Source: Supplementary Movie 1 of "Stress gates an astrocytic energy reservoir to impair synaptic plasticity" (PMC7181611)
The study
The authors use acute brain slices from mice to ask whether a single bout of swim stress affects gap junction coupling between astrocytes, the supply of energy substrates to neurons, and synaptic plasticity.

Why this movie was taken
It illustrates the real-time coupling assay. Astrocytes were identified with the dye SR101 (left panel, red). One was then patched with a pipette (dashed outline) containing a second fluorescent dye, labelled Alexa-488 in the frames (right panel, white); this dye is small enough to pass through gap junctions. The opening frame shows only the SR101 panel. Two-photon imaging, single focal plane, 512 x 512 pixels at 1 Hz according to the methods; a clock in seconds is printed on the Alexa-488 panel and reads 298 sec at the end. Scale bar 20 µm. The slice is probably neocortex; the region and whether the mouse was naïve or stressed are not stated for this movie. No gap junction blocker is mentioned.

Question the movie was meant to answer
After one astrocyte is patched, where is Alexa-488 signal seen, and how does it change over time in each SR101-labelled cell?

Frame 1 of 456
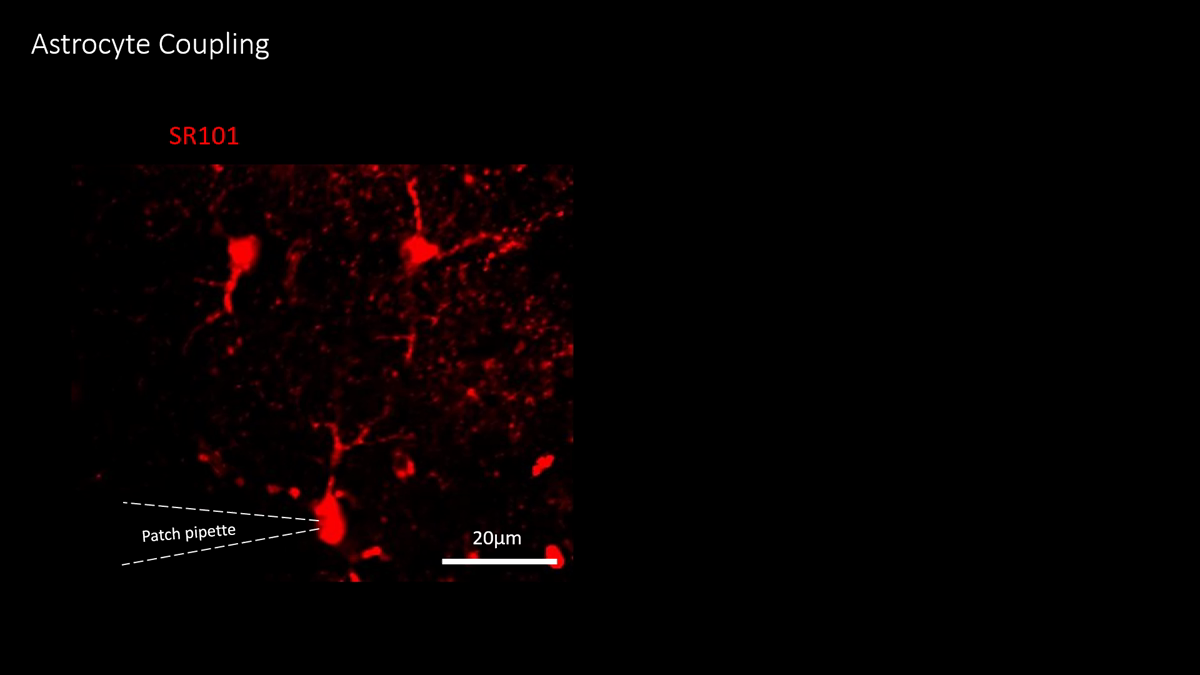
Astrocytes in this slice belong to a network whose members are usually joined, in other work, by gap junctions of connexin 43 and connexin 30 where their fine processes meet. These channels let ions and small molecules such as glucose and lactate pass from cytoplasm to cytoplasm, so the network can buffer potassium and share fuel that supports neurons and their synapses. The experiment probes that route by filling one astrocyte with Alexa-488 from a patch pipette. If the cells are coupled, the dye should diffuse into neighbours, with a delay and a shallower rise set by the number of open junctions and the length of the path.

At this point the frame provides only the map of candidates. SR101, which astrocytes take up from outside, fills three clear somata with branching processes: the cell at the pipette tip and two others, each roughly 50 µm from it. The punctate SR101 signal between them is probably fine processes crossing the focal plane, so the cells could connect directly or through astrocytes above or below it. SR101 marks identity, not coupling, and can also enter some oligodendrocytes. The Alexa-488 panel is not yet shown, so its darkness says nothing about whether dye has entered any cell.

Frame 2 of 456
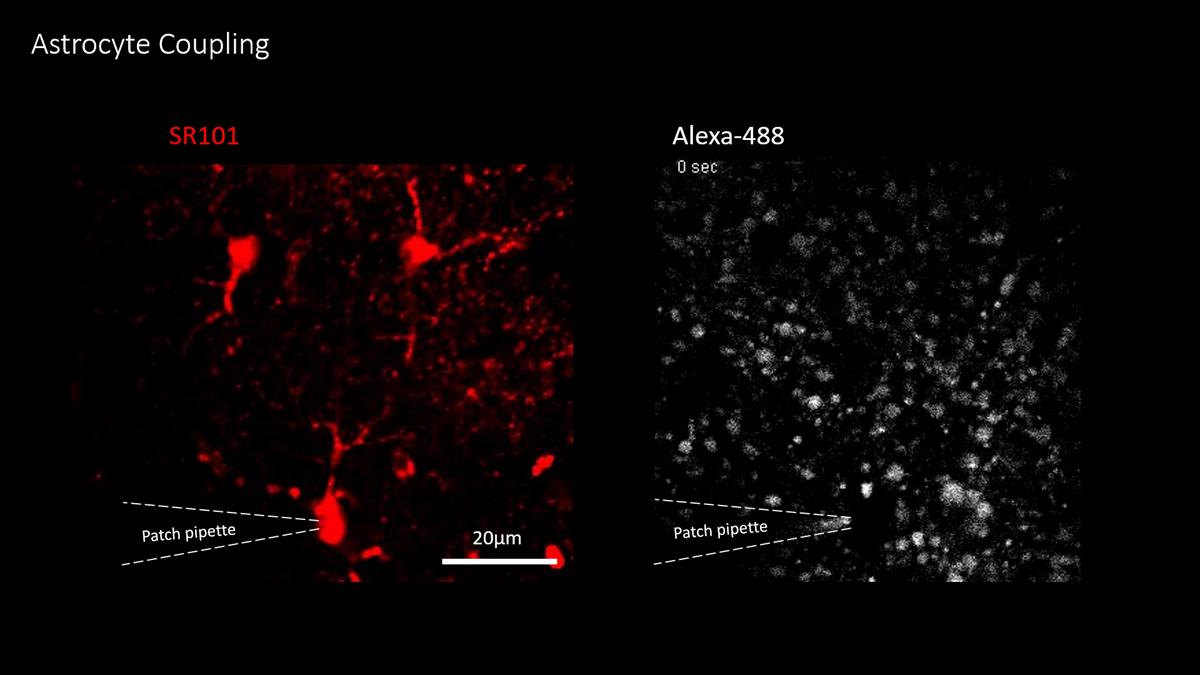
The patched astrocyte has not yet visibly filled, so this is the baseline for the assay. At 0 sec Alexa-488 is detectable just inside the pipette tip, but the soma it touches is dark, as if the membrane under the tip is still a barrier or has only just been ruptured. The two distant SR101-labelled somata also show no clear cell-shaped signal, so any later rise in them can be measured from near background.

The tissue is not blank, however. Faint puncta and blobs lie throughout it, mostly without matching SR101 somata. They are probably autofluorescent material, or dye expelled while the pipette approached and then trapped or taken up, and are not evidence of coupling. One brighter spot sits near the base of the patched cell's main process; with the soma dark, it is more likely part of this background than the start of filling, though one frame cannot settle that.

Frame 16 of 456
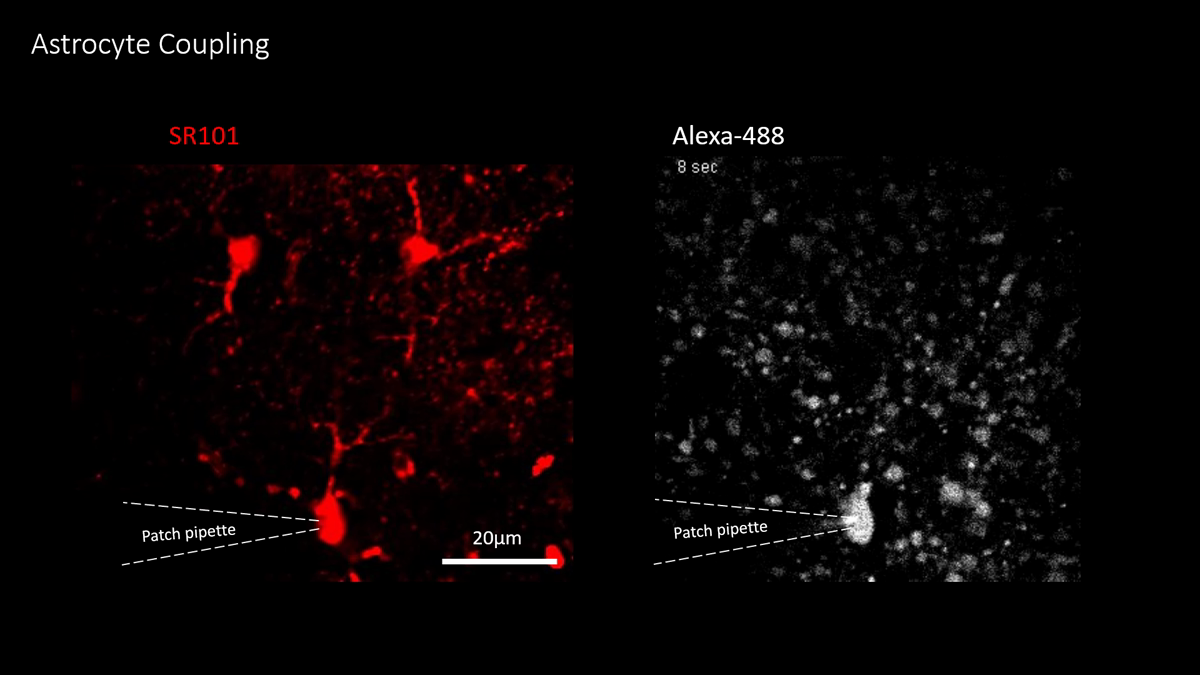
The patched astrocyte's membrane has now opened to the pipette, and Alexa-488 is flowing into its cytoplasm. The soma stays dark through 5 sec, so the membrane was still intact under the tip at 0 sec. By 7 sec dye outlines the whole cell body, and at 8 sec it is brighter still. So abrupt a start fits rupture of the membrane patch into whole-cell mode. A small dye should cross a soma about 10 µm long in under a second, so the continuing rise is probably limited by the narrow opening at the tip.

The dye seems confined to this cell, since the tissue beside it does not brighten as a leaking seal would make it. Signal reaches the base of the main process, but the finer branches and the two distant astrocytes show no clear filling, so coupling is still untested. The bright spot at that base persisted unchanged while the soma was dark, supporting its reading as background.

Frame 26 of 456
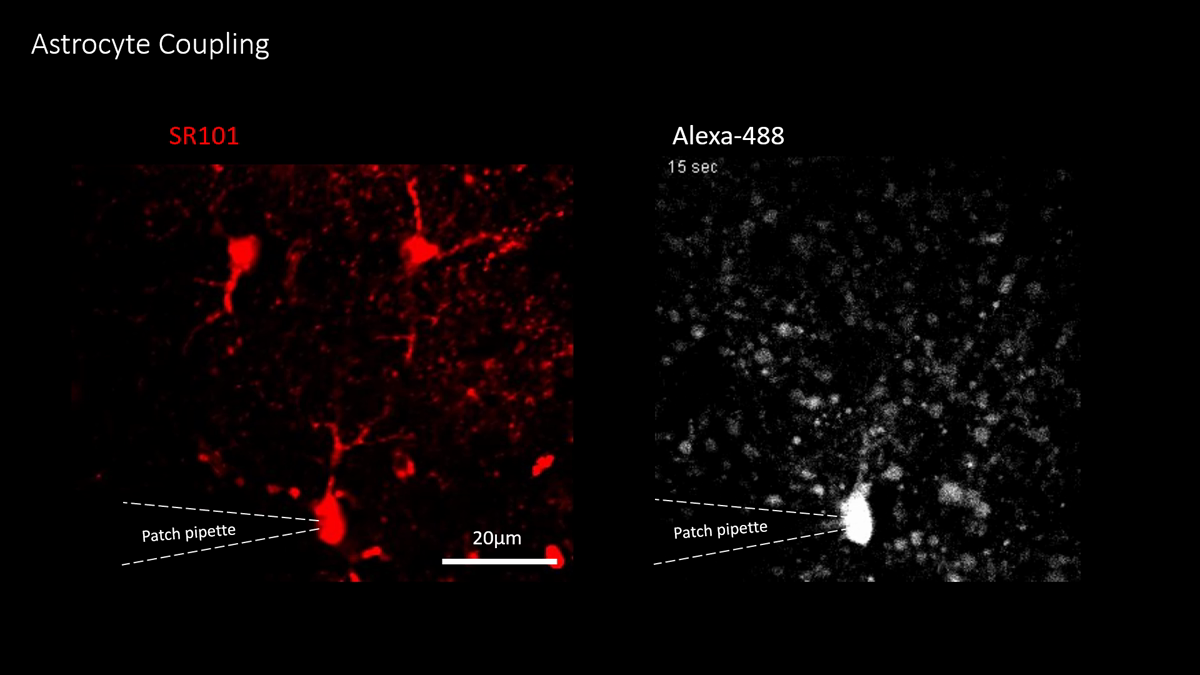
The patched astrocyte is now passing Alexa-488 from its soma into its process tree, the first leg of any path to a neighbour. The cell body brightens quickly to about 10 sec, after which the display is increasingly saturated and hides any further rise. From about 10 sec the main process emerges as a faint column, and by 15 sec it can be followed roughly 10 µm to the fork seen with SR101.

A small SR101-positive spot just beside the soma also lights up from about 8 sec, only a second or two after the cell body. So short a lag suggests a process of this same cell, joined to the soma just above or below the focal plane.

Free diffusion would cover 10 µm in about a second, so the slower appearance of the main process probably reflects limited supply through the tip and the small volume of a thin process, which needs more dye to rise above background. The faint haze around the column may be dye in fine leaflets too thin to resolve, where gap junctions are expected.

The dark gap beside the soma stays dark, further evidence against a leak. Neither distant astrocyte shows a rise, but at this early stage that does not argue against coupling.

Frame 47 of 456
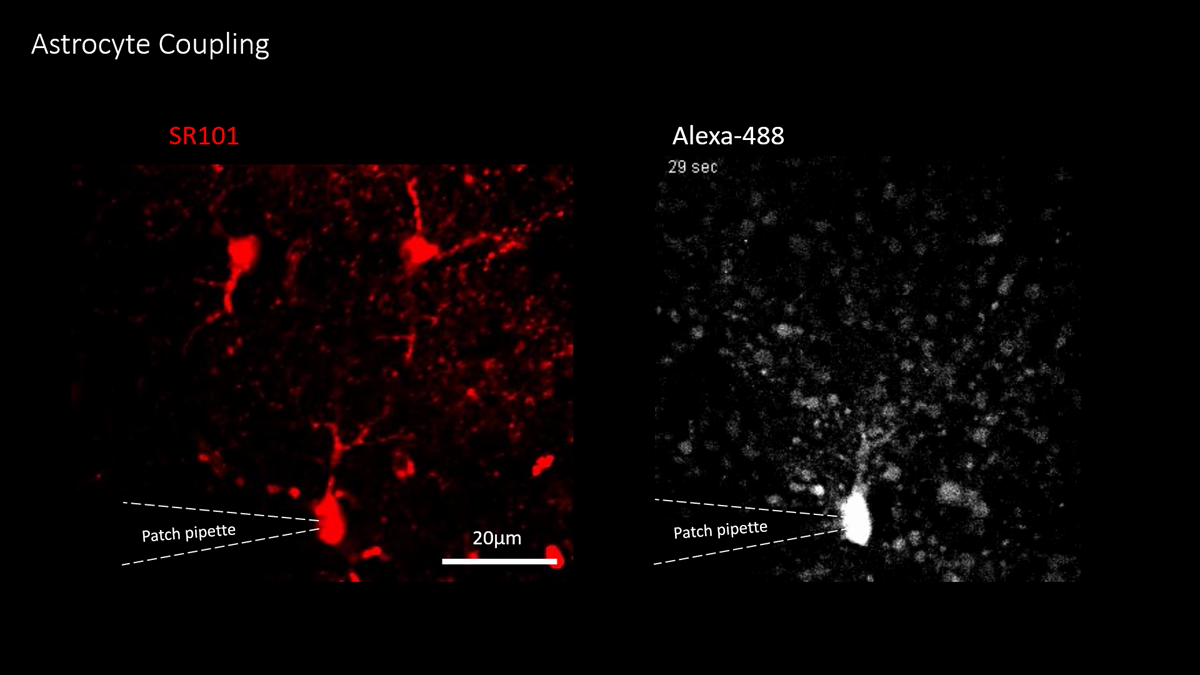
The patched astrocyte is now loading its finer branches, bringing Alexa-488 closer to the leaflets where gap junctions would lie. The main process strengthens gradually between 15 and 29 sec. From about 22 sec its fork resolves into short branches matching the SR101 tree, the clearest reaching several micrometres past the fork. Dye probably has to build up in each narrow branch, with its much larger membrane-to-volume ratio and side leaflets, before the signal clears background.

The SR101-positive spot beside the soma keeps brightening, and a second profile farther from the soma now brightens behind it. This outward order fits dye moving along one process of the patched cell that weaves through the focal plane. A coupled neighbour's process remains possible but less likely, because dye arrived so soon after break-in.

Neither distant astrocyte shows a soma-shaped rise. Dye crossing junctions now could still be too dilute to detect there, so coupling remains unresolved.

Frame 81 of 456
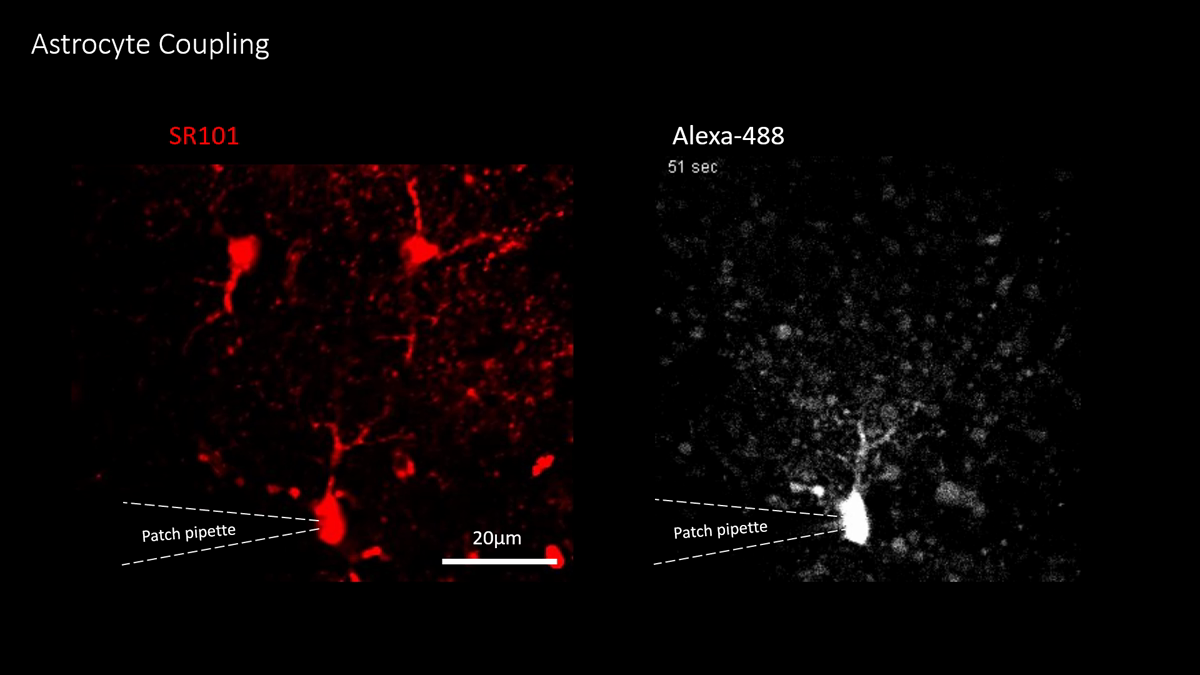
The patched astrocyte keeps filling outward, and Alexa-488 now marks more of its process tree. The main process and fork sharpen gradually, most clearly by 40 to 44 sec. One branch can then be followed about 10 µm beyond the fork, along the same path as in SR101. This slow advance fits diffusion from a steadily supplied soma into narrow branches that lose dye to their side leaflets. The grainy signal around the tree also rises while the tissue beyond it fades, as filling leaflets too fine to resolve would produce.

Beside the soma, the early bright spot and its neighbour have become a short, nearly continuous line matching SR101, which strengthens the reading of one process of the patched cell weaving through the focal plane.

Many puncta farther away dim, as bleaching or clearing of background material would produce. Against that fall, the soma interior of the distant astrocyte on the pipette's side, empty of signal until about 40 sec, gains a trace from about 47 to 50 sec, and the other may just be starting. Other signal-free gaps far from the tree stay empty, so this is probably the first dye to cross into the network, although it is still too faint to show a cell's shape.

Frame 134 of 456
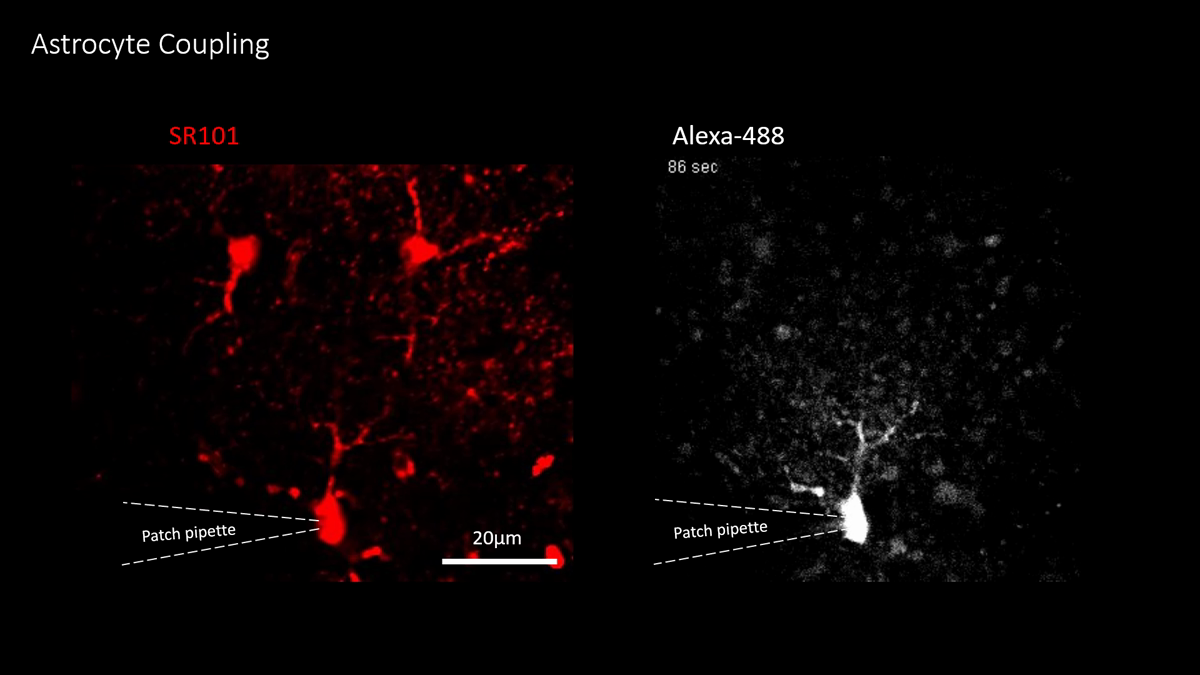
Alexa-488 has now crossed into both distant astrocytes, making gap junction coupling the best explanation for its spread. The SR101-labelled soma on the pipette's side of the field is faintly visible by about 60 to 68 sec and roughly doubles by 86 sec. The other follows by only about 5 to 10 sec and is also a soma-shaped patch by 75 to 86 sec. Surrounding puncta keep dimming and signal-free gaps elsewhere stay empty, which argues against a general rise in background. Extracellular dye also seems unlikely, since nearer tissue does not flood.

The delay of about 40 sec between break-in and the first trace far exceeds free diffusion over 50 µm (several seconds). Narrow branches, limited junctional permeability and dilution in the receiving soma probably account for it, and the route may pass through astrocytes outside this plane.

Meanwhile, the patched astrocyte's branches sharpen out to their tips, as further dye loading would produce. Beyond its opposite pole, at the edge of the field, SR101-positive processes also begin to fill. They start about as late as the distant somata, so they may belong to another coupled cell, or to a branch of the patched cell that leaves the plane.

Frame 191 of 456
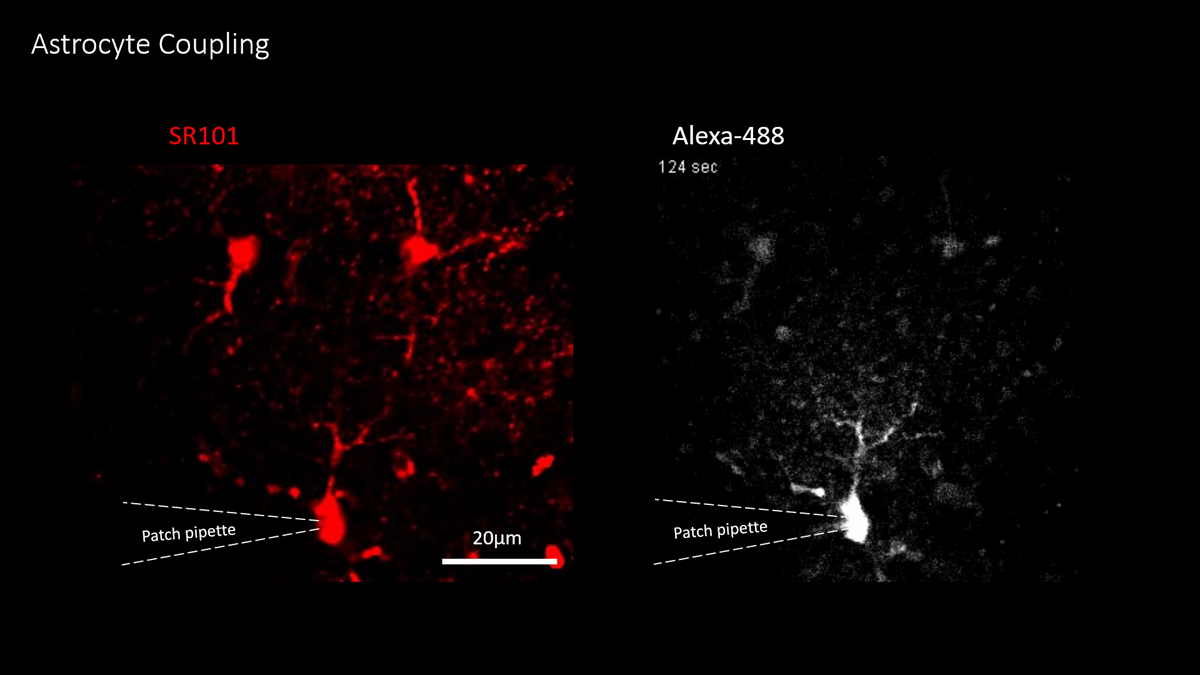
Both coupled astrocytes are filling steadily, and each roughly doubles in brightness between 86 and 124 sec. The first recipient's main process is traceable along the SR101 path by about 105 sec, and a thin process of the second by 105 to 124 sec. Dye following each cell's own shape, while unmatched puncta fade, argues against extracellular spill.

Both somata lie about 50 µm from the patched cell, and the second trails the first by only about 10 to 15 sec at equal brightness. The two routes are therefore probably similar in overall resistance, with slightly fewer open junctions, a longer path or less exact focus for the second.

The patched astrocyte's main process and long branch now change little, as if supply nearly balances loss to leaflets and neighbours, although the fork still brightens. About 17 µm from its soma, a small SR101-labelled ring has also gained Alexa-488 since the first minute and now shows part of its outline. Its width of about 4 to 5 µm would suit astrocyte endfeet around a capillary, though no vessel marker confirms this. The processes beyond the patched cell's opposite pole nearly double too, so the network is filling in several directions at once.

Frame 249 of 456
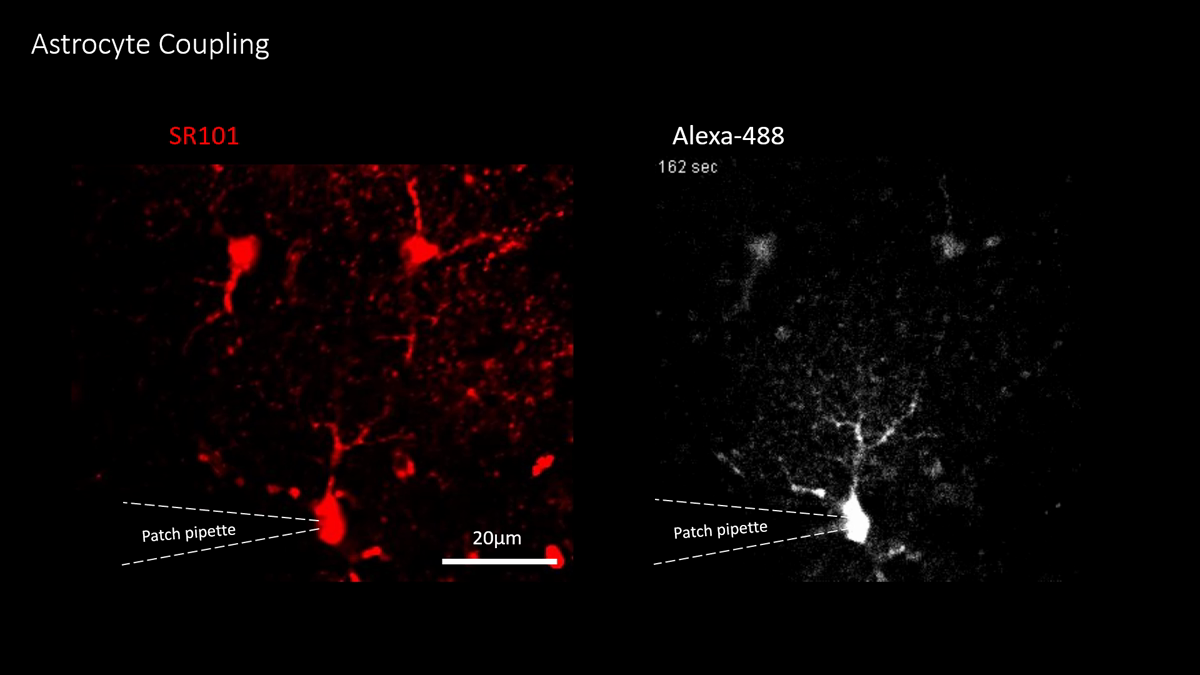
The coupled astrocytes are still taking up Alexa-488 clearly faster than they lose it. Between 124 and 162 sec the first recipient's soma brightens by about a third and the second's by somewhat more, and their main processes stay traceable along the SR101 paths. The rise is slower than before, most clearly in the first recipient. Onward loss to its own fine processes and to further neighbours, some outside this plane, could slow it, and so could bleaching.

An unmatched round spot near the first recipient fades over the same interval, so background still does not explain the gain. Some bright SR101 profiles to the far side of the patched cell stay dark for Alexa-488, which argues against SR101 bleed-through and shows that SR101 labelling alone does not predict dye entry.

The patched astrocyte's branches hold nearly steady. The grainy halo around them dims, but less than distant puncta do, consistent with dye-filled leaflets mixed with fading background. The small ring levels off near its full brightness, while the processes beyond the patched cell's opposite pole keep brightening.

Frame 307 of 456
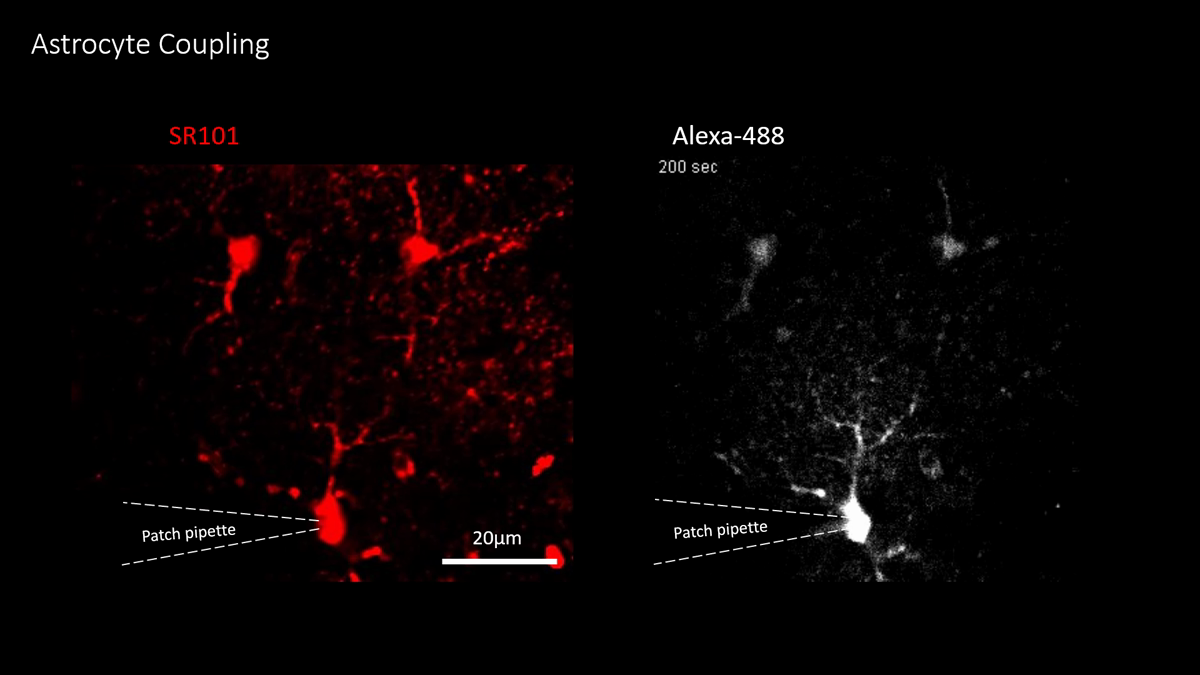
The two recipients now diverge. Between 162 and 200 sec the second recipient's soma brightens by about a quarter while the first gains only about a tenth, so by about 185 to 190 sec the cell that filled slightly later has caught up. The first may be losing dye onward almost as fast as it arrives, while the second is still well supplied; bleaching or a slow focus shift could also contribute. The second recipient's process pointing away from the patched cell gains signal alongside its soma, which supports real filling of that cell, although a focus shift could brighten both.

Between the second recipient and the patched cell, a thin SR101-positive process shows faint Alexa-488 and gains only slowly.

Near the patched soma, the small SR101-labelled ring keeps the brightness it had already reached. It looks clearer mainly because the tissue around it fades, so it is probably near equilibrium with whichever cell feeds it, either the patched astrocyte or a coupled neighbour. The patched cell's long branch changes little and its main process dims slightly, while the brightest SR101 profile beyond the ring remains dark for Alexa-488, so entry is still selective.

